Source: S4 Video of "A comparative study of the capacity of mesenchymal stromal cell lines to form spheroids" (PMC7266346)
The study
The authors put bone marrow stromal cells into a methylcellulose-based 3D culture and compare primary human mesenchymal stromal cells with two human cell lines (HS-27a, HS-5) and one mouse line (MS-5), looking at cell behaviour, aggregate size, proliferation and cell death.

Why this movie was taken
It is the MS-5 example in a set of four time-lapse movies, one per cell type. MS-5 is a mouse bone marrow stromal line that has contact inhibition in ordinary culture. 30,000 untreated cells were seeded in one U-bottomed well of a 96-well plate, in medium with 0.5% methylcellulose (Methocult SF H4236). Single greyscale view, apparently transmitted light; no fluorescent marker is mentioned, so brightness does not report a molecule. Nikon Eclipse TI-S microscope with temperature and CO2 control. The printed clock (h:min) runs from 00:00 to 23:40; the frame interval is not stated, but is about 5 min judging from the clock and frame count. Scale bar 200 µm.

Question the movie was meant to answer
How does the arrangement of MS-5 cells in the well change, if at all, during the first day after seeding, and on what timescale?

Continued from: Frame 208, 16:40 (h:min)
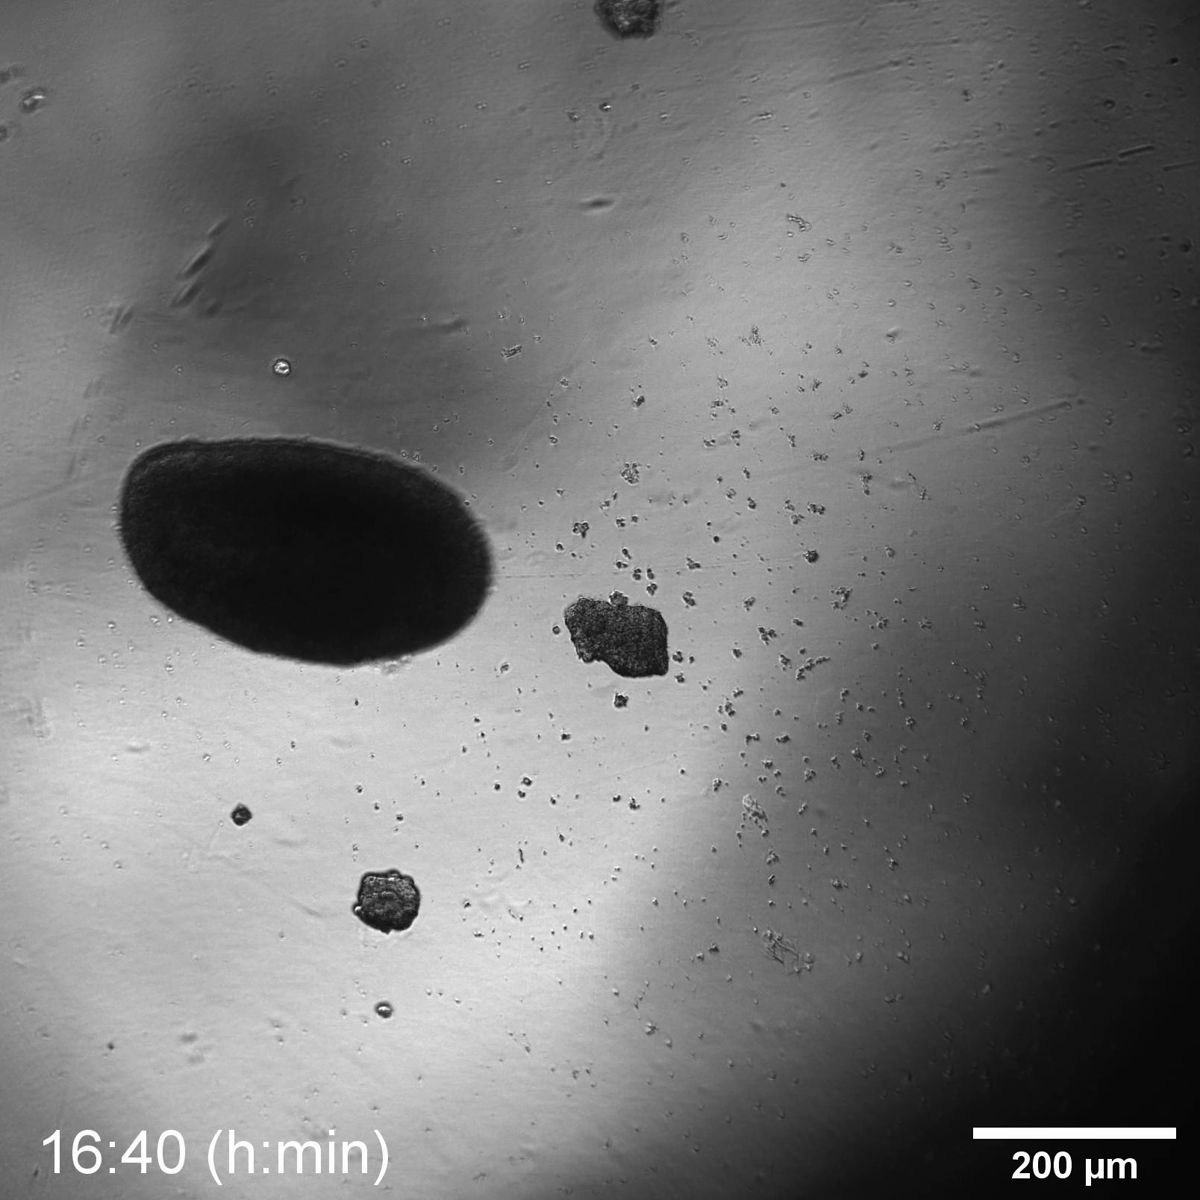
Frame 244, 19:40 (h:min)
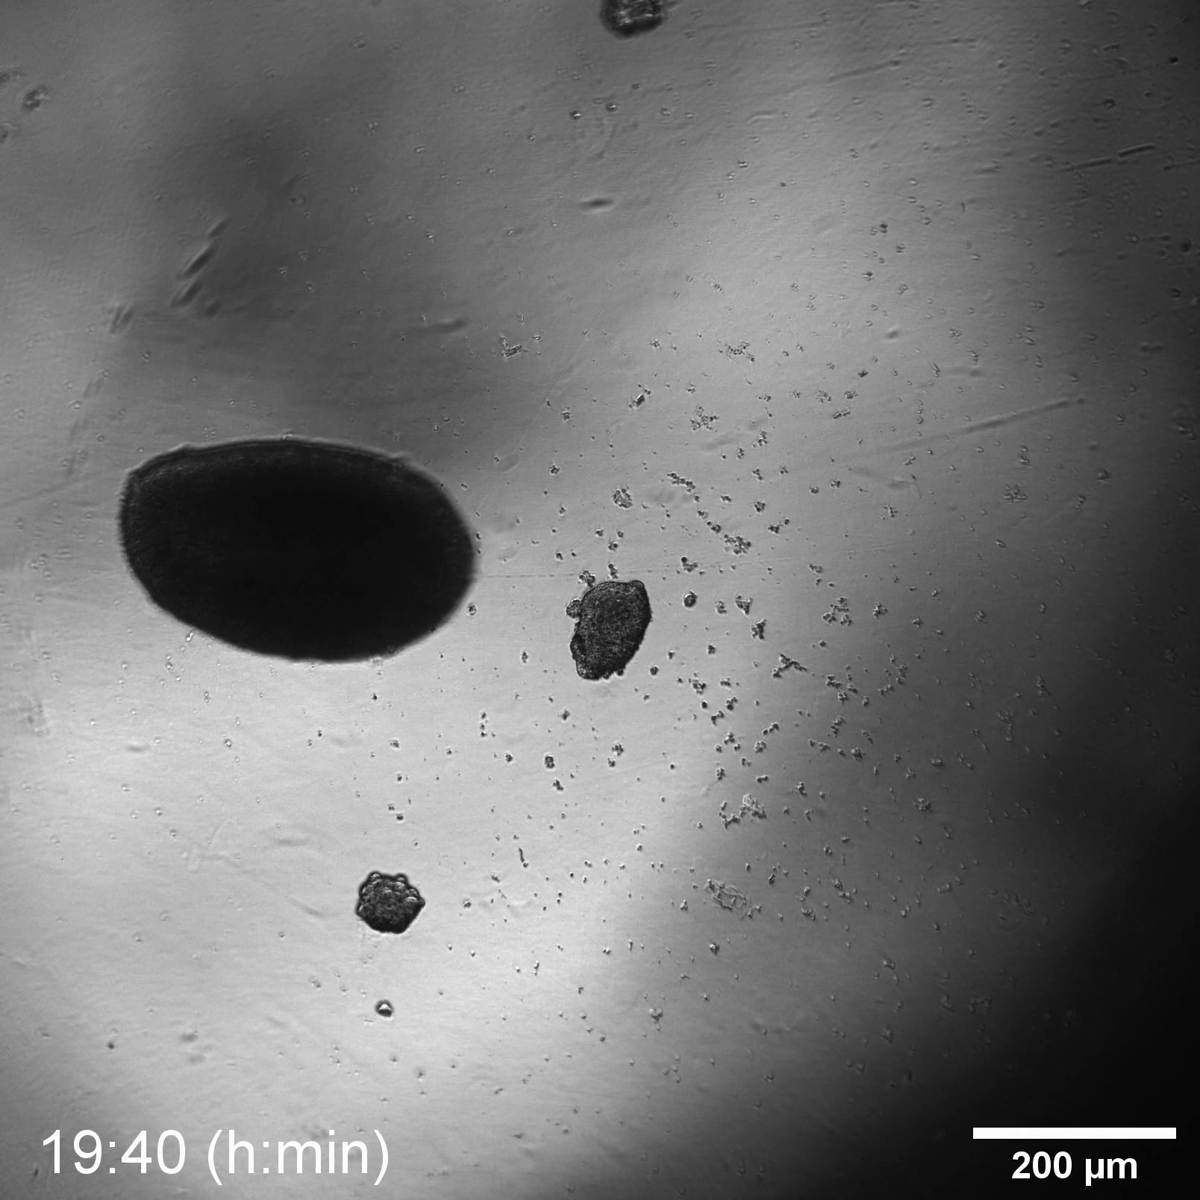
The MS-5 cells at the low point have fused into one smooth body and still collect clumps, while the main aggregate compacts ever more slowly. The waist is gone by 17:40, and the merged body turns a further 80° or so by 18:40. That turn precedes the larger arrivals, so settling on the floor or uneven cell traction are likelier causes than their impact. It remains elongated, about 110 µm long, so fusion outpaces rounding.

A small clump that had sat beneath the main body for about nine hours breaks loose around 16:45. It reaches about 7 µm/min, slows to 1–1.5 µm/min near the low point, docks by about 18:50 and becomes a bulge in the flank. Another emerges beside the main body's right shoulder and joins by 19:40. The mini-aggregate that slid in from the lower left stays where it stopped. Fine particles to the right also cluster; if they are debris, sticking alone need not require living cells.

The main body's long axis shortens from about 382 to 361 µm, its right tip retracting at 0.09 µm/min, suggesting that tissue resistance increasingly opposes cell–cell tension. The left end holds, and the gap widens to about 95 µm.

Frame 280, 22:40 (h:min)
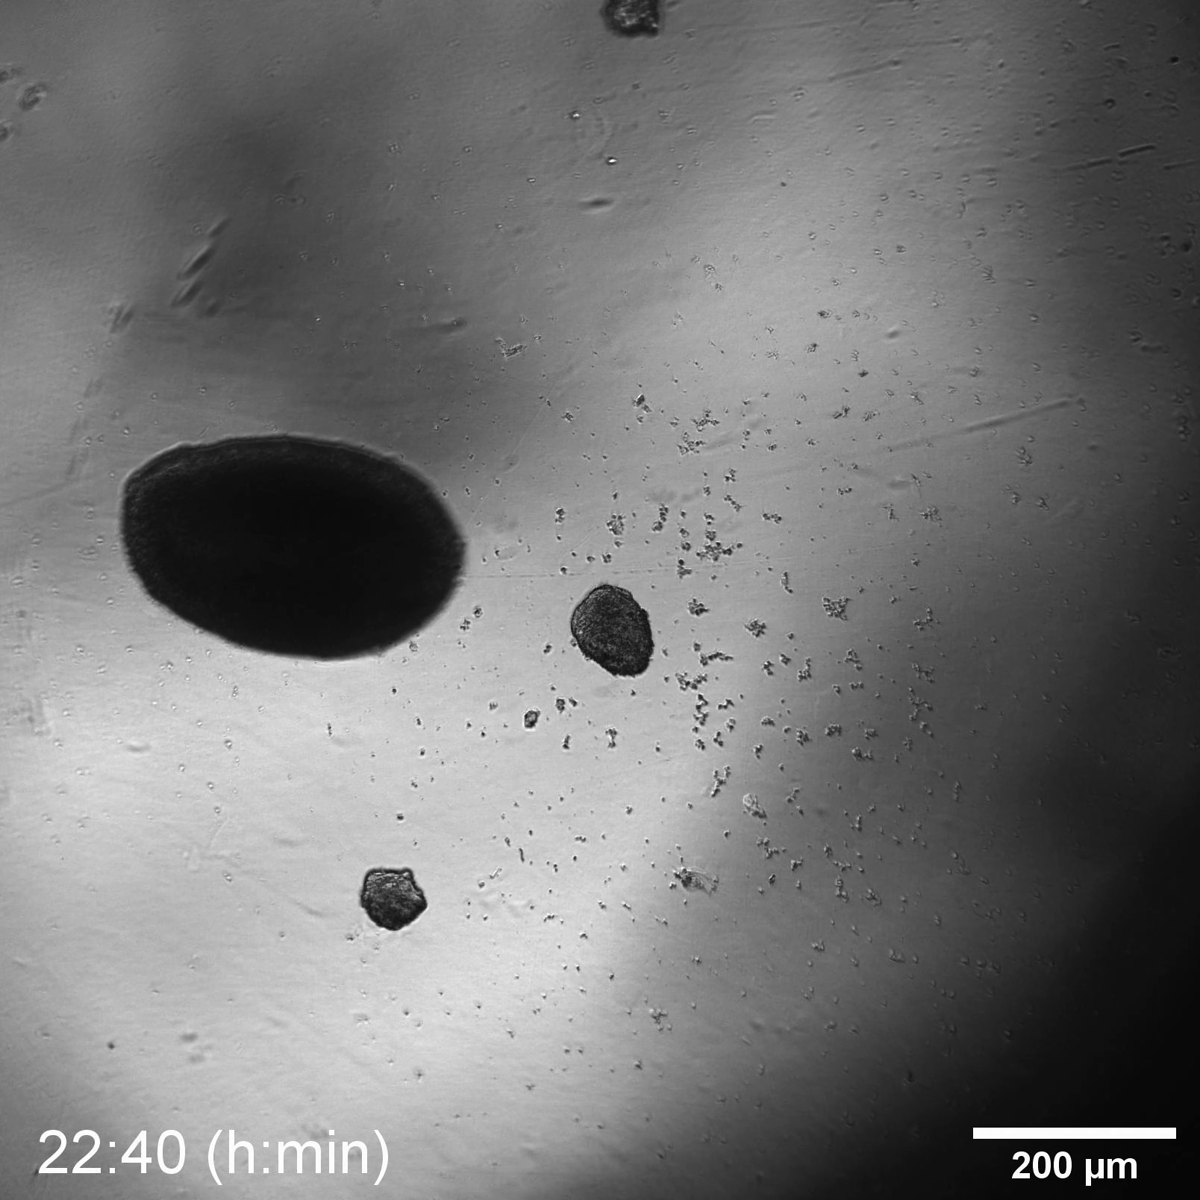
The MS-5 aggregates are now mainly smoothing their surfaces, while the main body creeps toward a rounder shape. The low-point body absorbs the bumps on its upper-left flank by about 21:10 and becomes a plump oval, shortening from about 110 to 100 µm. Its long axis turns roughly 55° without a large clump striking it, which favours settling or uneven cell traction. The lower-left mini-aggregate, at first studded with distinct round cells, also becomes smoother and more angular, probably as cell–cell contacts spread and cortical actomyosin flattens the surface.

Recruitment is down to one small clump. It sits still until about 20:45, then breaks free, passes the lower-left mini-aggregate without being captured and slows from about 6 to 1.6 µm/min toward the low point. The mini-aggregate, though larger, stays put to within several micrometres, so it is probably attached to the wall.

The main body's long axis shortens from about 361 to 346 µm, nearly 5 µm/h, without narrowing, so it remains elongated after nearly a day.

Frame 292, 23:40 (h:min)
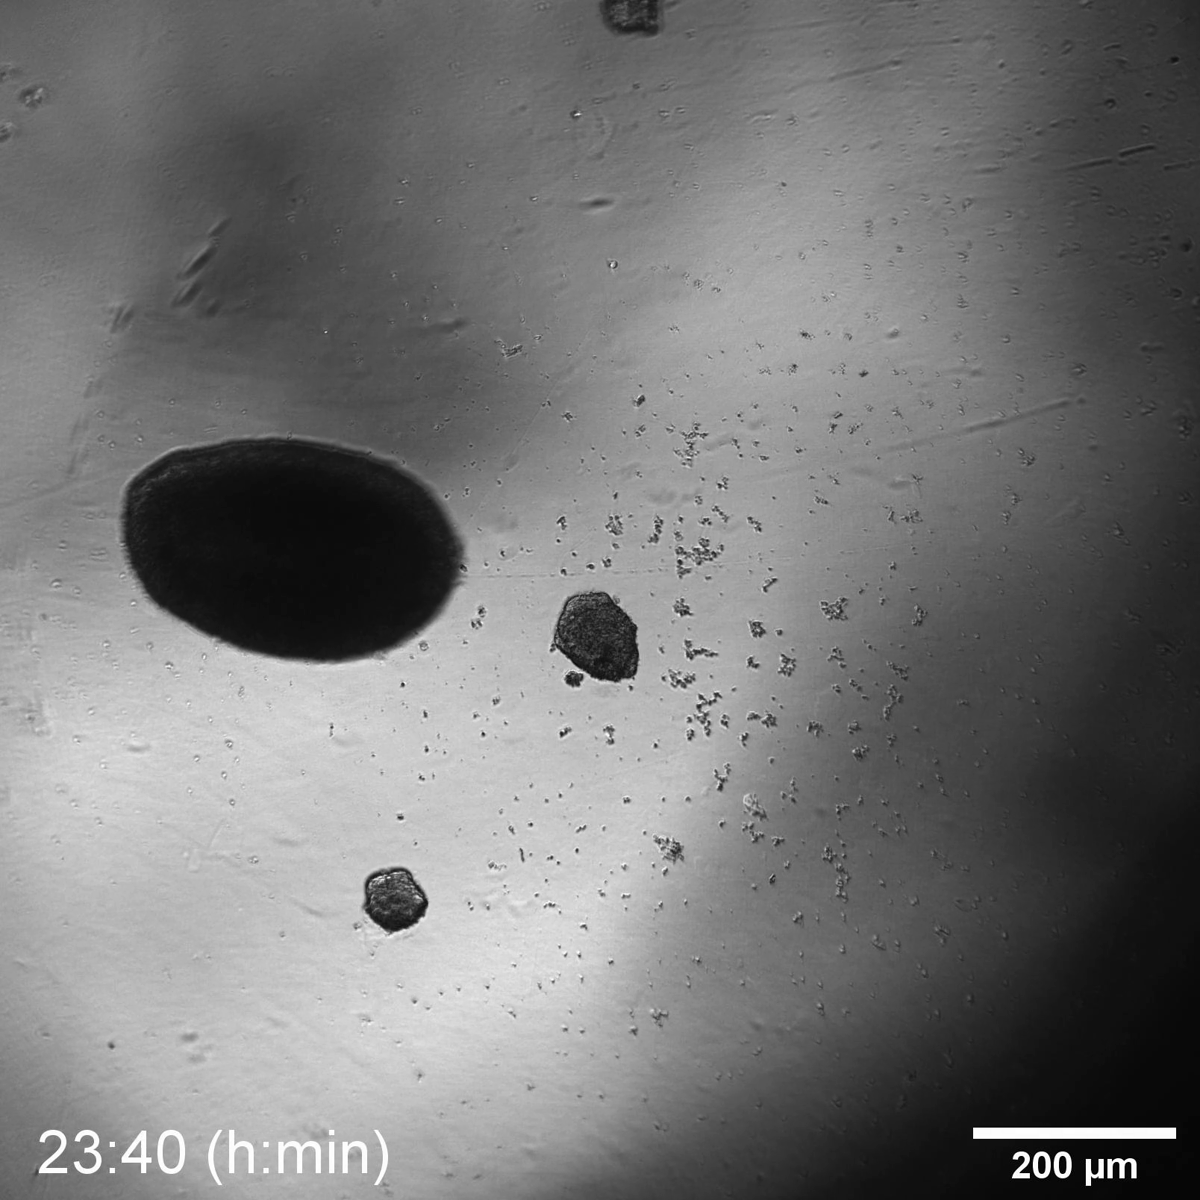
The main MS-5 aggregate is still compacting, though very slowly: its long axis shortens from about 346 to 343 µm, near the limit of measurement in one hour but continuing the smooth slowing of the past day. Tension and tissue resistance therefore appear to be approaching balance without having reached it, while the body is still an ellipsoid about 1.6 times as long as wide.

The small free clump picks up a neighbouring particle by 23:00, then slows from about 1.2 to 0.5 µm/min near the low point. After 23:20 the low-point body shifts roughly 15 µm toward it, almost closing the gap, though contact is not clear. Some nearby particles shift the same way, so passive settling may contribute alongside cell traction. The body's outline also becomes bumpier, so surface smoothing is not one-way. The stationary lower-left mini-aggregate becomes rounder, as cortical tension would favour.

Over the day, MS-5 cells gathered within about 1 h, contracted and thickened mainly by 7 h, then compacted slowly, leaving one large aggregate and several small ones. This view cannot show cell survival or proliferation.

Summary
MS-5 cells, with little to grip in methylcellulose, assembled in stages by sinking, sticking together and then probably pulling on one another. At 00:00 they were dispersed spheres. By 00:40 they had settled into a branched network that was already drifting inward, and by 01:15 sliding rafts had formed a disc about 1 mm across; gravity on the curved floor explains this better than crawling. From about 01:35 to 02:20, signs of tension appeared. The sheet contracted to about 0.78 mm by 03:05, then its edge became a thick cuff that closed over the centre by about 06:55. Actomyosin acting through cadherin-type contacts is the likely motor, but neither was imaged. In mouse fibroblasts, loose aggregates form in U-bottom wells even when compaction is delayed, and N-cadherin level appears to be key to that compaction [PMC7787963], which fits gathering first and pulling later. The dense body then shortened ever more slowly at nearly constant width, its long axis falling from about 507 µm at 07:40 to 411 µm at 13:40 and 343 µm at 23:40, probably as tissue resistance approached balance with tension. Late arrivals built a separate body near the well's low point, its two lobes fusing by 17:40.

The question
The arrangement changed completely, from dispersed single cells to one dense ellipsoid, about 343 by 219 µm, with several smaller aggregates. Gathering took about 1 h, the main contraction and thickening lasted until about 7 h, and slow compaction was still continuing at about 3 µm/h by 23:40, with no true plateau. The movie answers this clearly for this well: 00:00 shows the suspension, 03:05 the contracting sheet, 04:35 the rimmed sheet, 13:40 the dense body and 23:40 the slow late stage. It answers only partly how this happens, because no force, adhesion molecule or depth was measured. One well cannot show how variable the timing is, nor whether the cells remained alive.

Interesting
First, the sheet contracted toward its upper-left corner, which began to give way at about 04:50, and the main body finished some 300 µm from the apparent low point. In the companion movies, primary stromal cells, HS-27a and HS-5 each end as one main body much nearer that point. MS-5 cells may have adhered to the well despite the methylcellulose; smaller clumps that sat still for hours and then suddenly slid away fit this. I am confident of the displacement, moderately of attachment. Non-adhesive coating or integrin blocking should restore symmetry.

Second, the sheet thickened from its rim inward (03:05–06:55). This could be tissue rolling, or cells piling up under edge tension. I am confident of the pattern, not of the mechanism. Light-sheet imaging of sparsely labelled cells would distinguish them; blebbistatin or N-cadherin blocking would test the motor and its coupling.

Third, the main body rounded only slowly, its length-to-width ratio falling from about 2.2 at 07:40 to 1.6 at 23:40, while smaller bodies fused and became more compact. The main bodies in the companion movies end almost round, including a primary-cell body about 310 µm across, so size alone does not explain the delay. The left end may still be held, or MS-5 tissue may become solid-like through jamming or matrix; mesenchymal spheroids elsewhere fuse more slowly than a liquid-drop model predicts [PMC7387529]. I am unsure which. Freeing that end, varying cell number and testing fusion of aggregates of different ages would help.

